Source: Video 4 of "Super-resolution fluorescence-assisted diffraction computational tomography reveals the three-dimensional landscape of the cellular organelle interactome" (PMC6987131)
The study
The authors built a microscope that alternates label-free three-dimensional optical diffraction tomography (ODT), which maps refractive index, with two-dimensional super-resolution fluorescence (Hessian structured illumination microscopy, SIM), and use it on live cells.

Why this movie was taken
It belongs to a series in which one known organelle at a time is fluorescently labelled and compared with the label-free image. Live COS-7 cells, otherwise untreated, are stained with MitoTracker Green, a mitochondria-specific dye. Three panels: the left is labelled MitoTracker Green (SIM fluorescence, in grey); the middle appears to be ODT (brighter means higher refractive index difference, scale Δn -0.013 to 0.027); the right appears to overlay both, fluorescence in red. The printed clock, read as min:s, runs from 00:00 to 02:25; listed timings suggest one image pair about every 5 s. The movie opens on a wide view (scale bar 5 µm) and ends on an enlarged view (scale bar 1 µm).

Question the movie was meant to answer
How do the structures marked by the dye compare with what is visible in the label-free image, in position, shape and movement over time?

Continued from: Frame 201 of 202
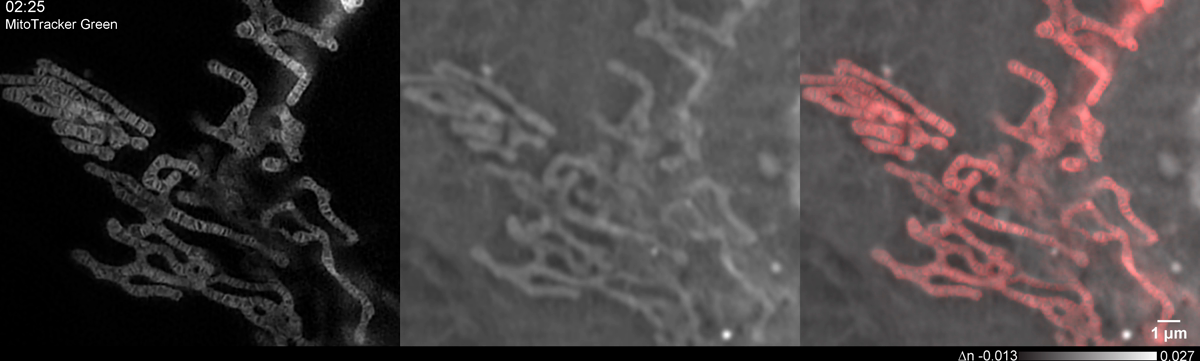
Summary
In this COS-7 cell, mitochondria form a mobile, branched network around the nucleus. Motors probably pull tubules along microtubules against membrane tension, while attachments and junctions hold the overall layout. The wide and enlarged parts show the same 2 min 25 s recording twice; between them one image, from 00:10, is held and enlarged, giving no evidence about motion. A neighbouring cell's swollen mitochondrion drew out a tail by 00:40 that mostly shortened by 00:50, then raised a new point from 02:10 that was still lengthening at 02:25. At the nuclear rim, a thread tying a broad mitochondrion to its bundle parted between 00:25 and 00:30 and stayed parted. In the flank, a mesh bridge disappeared between 00:05 and 00:15. These are the best fission candidates. A tubule tip closed a loop and parted again by 00:45, and the flank's edge-facing hook opened between 01:05 and 01:15 and stayed extended. A dense granule reached a tubule by about 01:05–01:15 and was gone by 02:10. By 02:25 the flank was rearranged, but still tubular. I confirmed no fission or fusion.

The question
The movie answers this partly, with clear agreement in the thin flank. There, most MitoTracker-marked tubules have a slightly denser label-free counterpart with matching position and shape (frames 94 and 129), and the match holds through larger rearrangements (frames 154, 179 and 201). A brief mismatch at frame 129 probably reflects a short delay between images. Agreement is weaker over the nucleus, where the long tubule and ring have only faint counterparts and small fragments often none (frames 81, 84 and 94), and in the crowded perinuclear band. At the parted rim thread, the label-free map kept a line after the dye gap opened. MitoTracker alone resolves cross-bands, probably cristae; refractive index alone shows dye-free granules and nucleus-like context. Without the dye, identifying every mitochondrion would be unreliable.

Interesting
First, mitochondrial tips extended within seconds, and several shortened again as fast. This could be a tug-of-war between kinesin and membrane tension. I am confident of the shape changes, less so of the cause. Label microtubules, then acutely inhibit kinesin-1 or depolymerise microtubules; extensions should become rarer.

Second, a moderately dense granule lay near the parting bridge, and such a granule later visited a tubule for about a minute. Its density resembles the LysoView-stained lysosomes of the companion movie more than lipid droplets, and in other cells lysosomes are recruited to mitochondrial division sites (PMC8429648). Its identity and contact remain uncertain, and one break could be coincidence. Image lysosome, lipid-droplet and Drp1 markers in three dimensions, and compare contacts with chance.

Third, a long tubule, a ring and fragments lie within the nuclear outline. The ring and long tubule lost focus and regained it at 02:10 while the flank stayed sharp, so they probably lie at another height, in thin cytoplasm above or below the nucleus or in envelope folds; the ring may be a curled mitochondrion. Their presence is clear, their depth unresolved. Fast three-dimensional imaging with matrix and nuclear-envelope markers would distinguish these.

